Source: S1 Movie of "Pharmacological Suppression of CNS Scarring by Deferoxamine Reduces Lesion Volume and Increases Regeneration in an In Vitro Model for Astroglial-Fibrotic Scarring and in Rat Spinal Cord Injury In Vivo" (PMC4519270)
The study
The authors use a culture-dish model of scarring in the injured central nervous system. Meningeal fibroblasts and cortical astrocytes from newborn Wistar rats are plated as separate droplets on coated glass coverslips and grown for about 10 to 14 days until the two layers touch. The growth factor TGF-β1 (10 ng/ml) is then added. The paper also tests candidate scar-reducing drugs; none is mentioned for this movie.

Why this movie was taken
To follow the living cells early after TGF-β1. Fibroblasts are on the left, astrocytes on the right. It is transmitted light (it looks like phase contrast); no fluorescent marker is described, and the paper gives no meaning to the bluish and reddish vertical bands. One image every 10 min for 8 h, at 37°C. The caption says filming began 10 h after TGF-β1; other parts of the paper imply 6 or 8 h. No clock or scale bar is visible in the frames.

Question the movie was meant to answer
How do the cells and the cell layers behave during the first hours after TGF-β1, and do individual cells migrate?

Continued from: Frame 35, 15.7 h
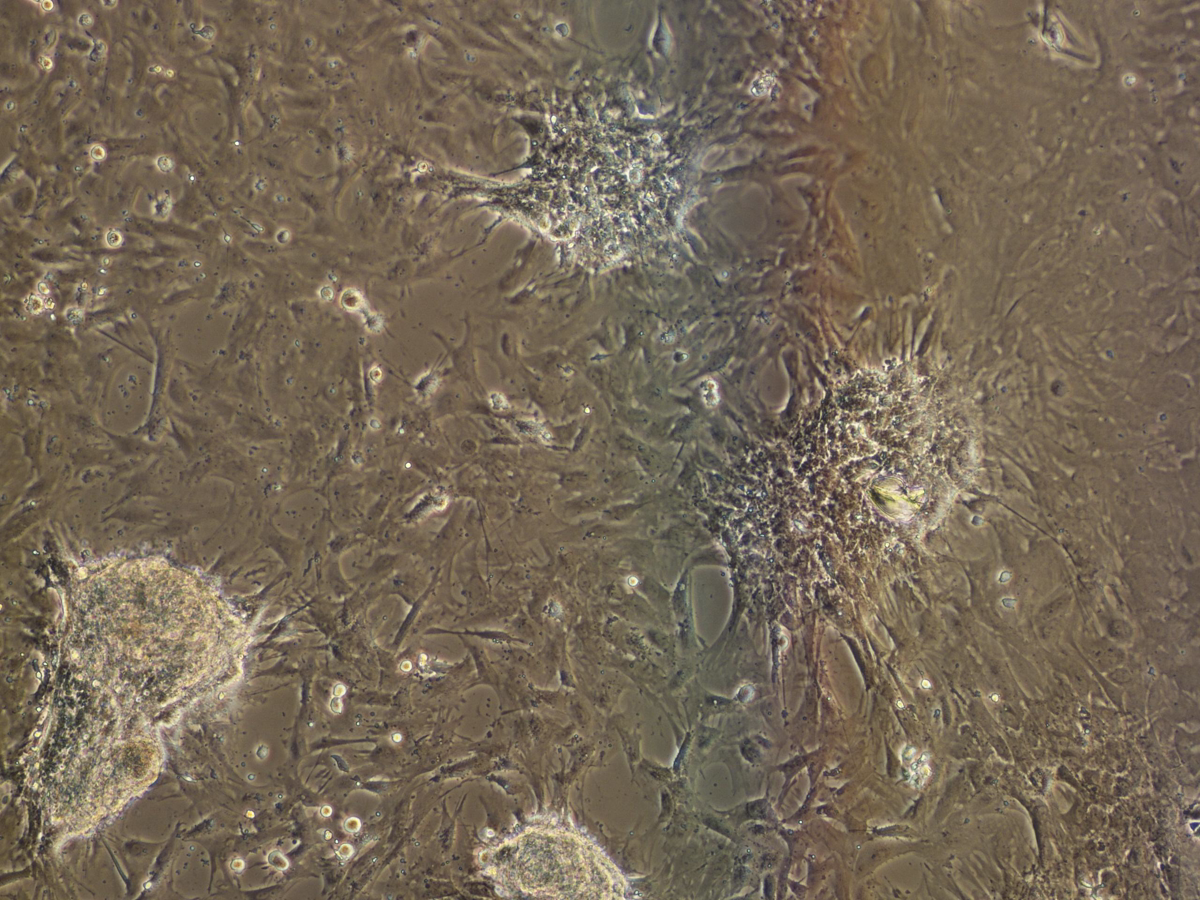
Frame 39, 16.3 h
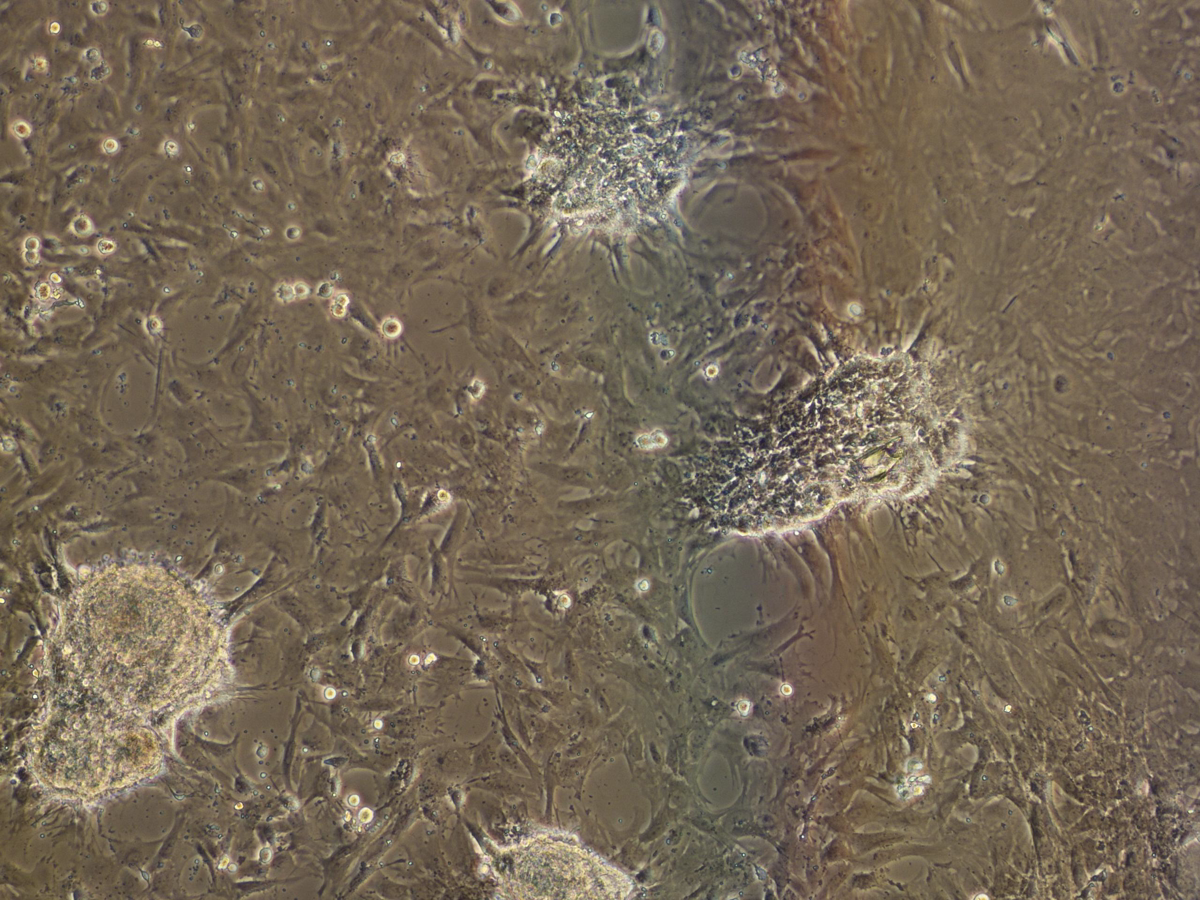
The junction mass now fails abruptly too, so the steady shortening I described is not its only mode. In the step to 15.8 h its whole lower part recoils upward into a compact, bright-edged margin. A particle embedded in its core had shifted by only about one rounded-cell diameter since 10.0 h; it now jumps that far in this step and again in the next, to 16.0 h, then creeps ever more slowly toward the upper end and the fibroblast side. The torn margin therefore moves first and the core follows, as expected if the remaining anchors yield in turn. Aligned processes still fan from that margin, probably remaining tethers. Much of the vacated ground is smooth and nearly cell-free, with flattened cells only at its flanks, so the mass probably took most of the thin layer with it, while the gap beside it widens.

The large fibroblast mass's lower lobe pulls up in the same step, then the mass rounds slowly. The two slips may be coincidental.

The upper mass's last fibroblast-side bundle carries its load until 16.2 h and is gone by 16.3 h. Its lower edge creeps upward more gradually.

Beside the junction, one cell rounds up by 16.0 h and is a doublet by 16.3 h, probably a division. Some bright rounded cells I grouped with debris may therefore be mitotic, but such local events do not explain the sudden recoils.

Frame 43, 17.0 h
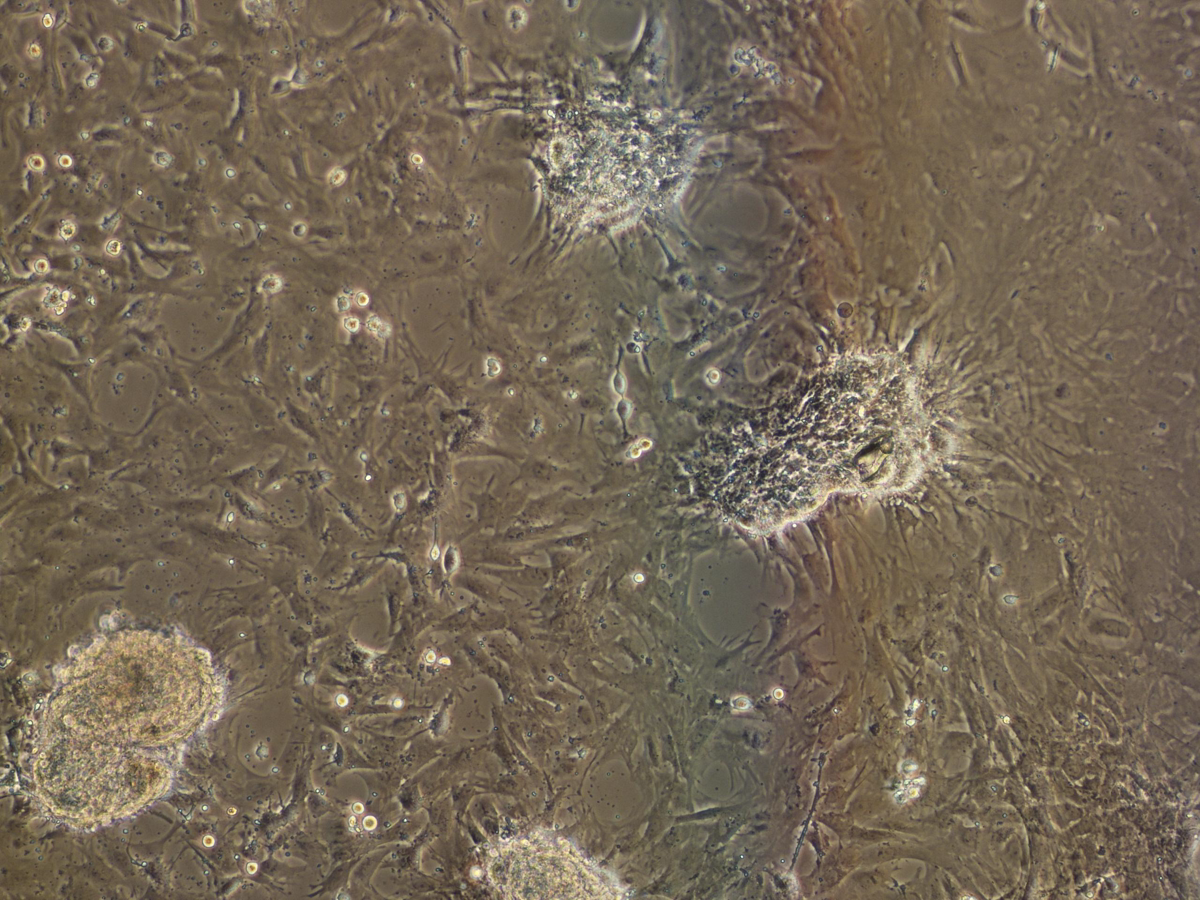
The large fibroblast mass releases its remaining far-end anchors and settles into a compact, two-lobed body. Its upper end drops sharply by 16.5 h as the attachments on the far shoulder give way, while the shoulder facing the junction stays pinned by strands that draw out toward neighbouring fibroblasts, probably because load passed to them. Those strands part by 16.7 h with a smaller drop, and the mass then nearly holds. Fewer surviving anchors may leave less stored tension to release. Thin, spread cells lie across much of the vacated ground within one step, again favouring peeling from an underlayer.

The lower mass also loses its pointed corner by 16.7 h. The junction mass instead deforms gradually, its lower margin becoming notched, probably as contraction works against the processes still fanning from it. The upper mass narrows as its fibroblast-side gap widens between taut strands.

Between the masses, rounded cells gather into a cluster, and others beside the junction become spindle-shaped. Such local movement is real but still does not explain the abrupt slips.

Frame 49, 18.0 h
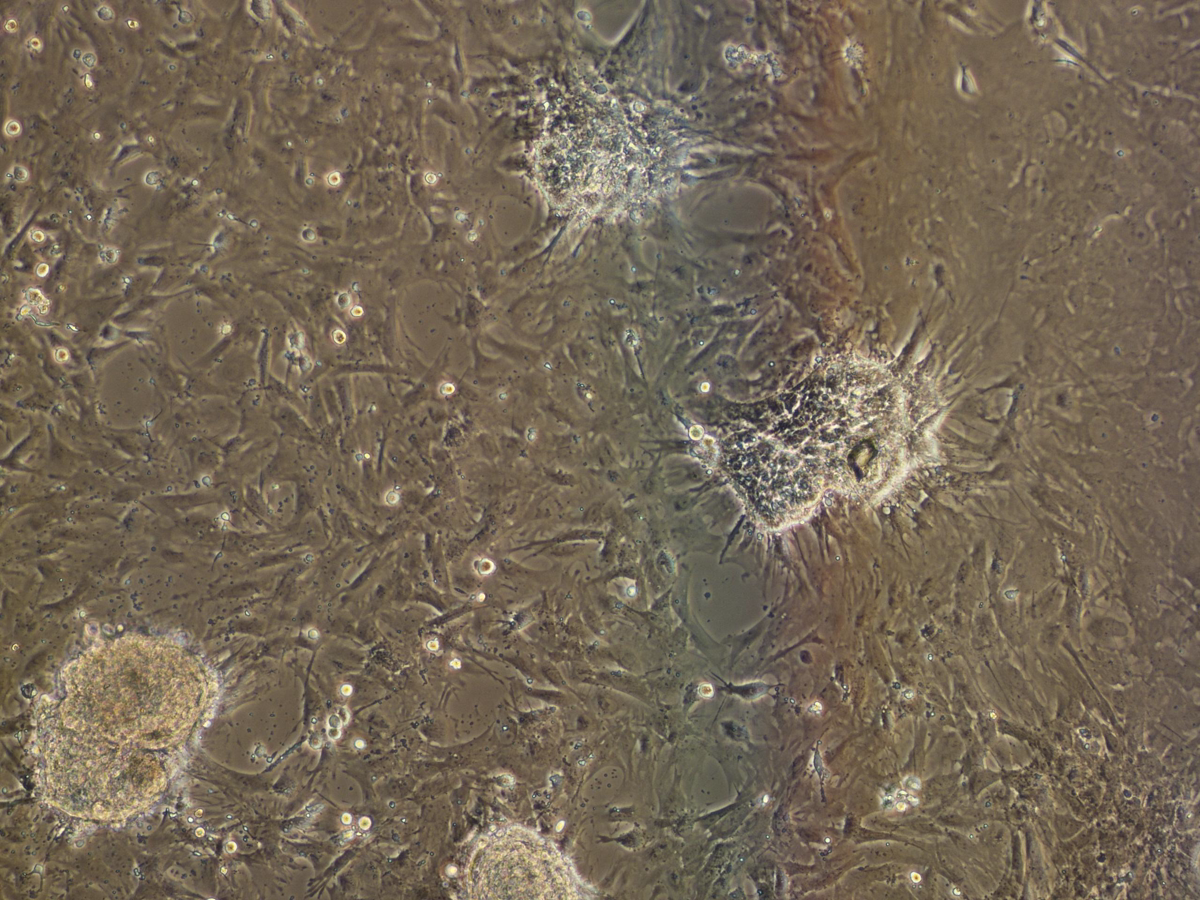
The junction mass slips once more, this time at its fibroblast-facing corner, which holds until 17.5 h and pulls in abruptly by 17.7 h. Flattened cells already lie beneath the vacated edge, again favouring peeling from an underlayer. Two rounded cells beside that corner then shift toward the mass with it, probably towed by an adhesive link, although active movement is possible. Its astrocyte-side fan draws into fewer, thicker spikes, probably the remaining loaded anchors.

The large fibroblast mass barely moves as its cleft softens, consistent with most of its tension being spent. The lower mass drifts and rounds gradually, while the upper stays stretched by taut junction-side strands.

One fibroblast-side cell is round at 17.3 h, peanut-shaped by 17.7 h and several bodies by 18.0 h, probably a division.

Across the movie, local motility exists, but collective contraction with repeated anchor failure explains the large displacements better. Attributing this to TGF-β1 still needs an untreated control.

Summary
Fibroblasts, and perhaps astrocytes, are joined into thick masses by cell contacts and probably matrix. The masses behave as if contracting against a limited set of anchors: tension is held, an anchor fails, the tissue recoils and the remaining anchors take the load. At 10.0 h (caption timing), the large fibroblast mass was already elongated and apparently tense. Its tip recoiled near 10.8 h and again by 11.2 h, and its stalk base released by 11.5 h. The bridge between the lower and junction masses tore from 11.3 h and had parted by 11.8 h, both ends withdrawing. Staggered slips followed: the lower mass at 12.8 and 14.2 h, the large mass's junction-facing side at 13.3 h and far end from 14.3 to 16.7 h, the upper mass's fibroblast side from 15.2 to 16.3 h, and the junction mass at 13.5, 15.8 to 16.0 and 17.7 h. By 18.0 h the large mass was compact and two-lobed and the lower mass showed only a rounded dome at the field edge, while the upper and junction masses kept radiating tethers. Thin fibroblasts remained between them, with about twice as many bright rounded cells as at the start, some probably dividing. The outer astrocyte layer stayed flat and largely continuous.

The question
The movie answers this partly. It shows clearly that the thick tissue reorganises as connected masses: compare the bridged, elongated masses at 10.0 h with the separated ones at 12.5 h and the compact ones at 18.0 h. The abrupt recoils near 10.8, 11.8 and 15.8 h fit contraction with anchor failure better than migration. Single cells shift locally, by about a cell length, and some near the junction mass move with it, probably passively. I saw no sustained single-cell migration that could explain the masses' displacement, but unlabelled, crowded cells are hard to track, so slow migration is not excluded; in other work TGF-β1 did raise migration of rat meningeal fibroblasts (PMC10991067). Without an untreated control or pre-treatment frames, TGF-β1 cannot be assigned as the cause, and very dense fibroblast sheets can peel and contract on their own (PMC13274700).

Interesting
1. Thick tissue sometimes withdraws over flattened cells already in place within one step (part of the ground at 14.8 h, and at 16.5 and 17.7 h), but elsewhere leaves nearly cell-free ground (11.2, 15.3 and 15.8 h). It may peel from a thin underlayer in some places and take that layer with it in others. Moderately sure. Test: confocal sections with sparsely labelled cells and fibronectin staining.

2. Slips are sudden and staggered, and sometimes nearly coincide at separate sites (11.2, 11.5, 14.2 and 15.8 h). The thin layer may pass load between them, a shared disturbance may trigger them, or it may be chance. The slips are clear; the coupling is a guess. Test: faster imaging, laser-cut the layer between masses, use traction force microscopy, and inhibit myosin with blebbistatin.

3. The large and lower masses become smooth and rounded, whereas the junction mass keeps a fan of spikes into astrocyte territory. A particle in its core moved only about one rounded-cell diameter before 15.7 h, then over three more by 18.0 h, partly toward the fibroblast side. Astrocytes, or the matrix they sit on, may anchor tissue more firmly, or this mass may simply be earlier in the process; in the companion movie from 24 h, a mass with a ragged fringe still compacts. Moderately sure of the difference, unsure of the cause. Test: GFAP and fibroblast-marker staining, longer filming of the same site, and junctions compared with fibroblast-only cultures.

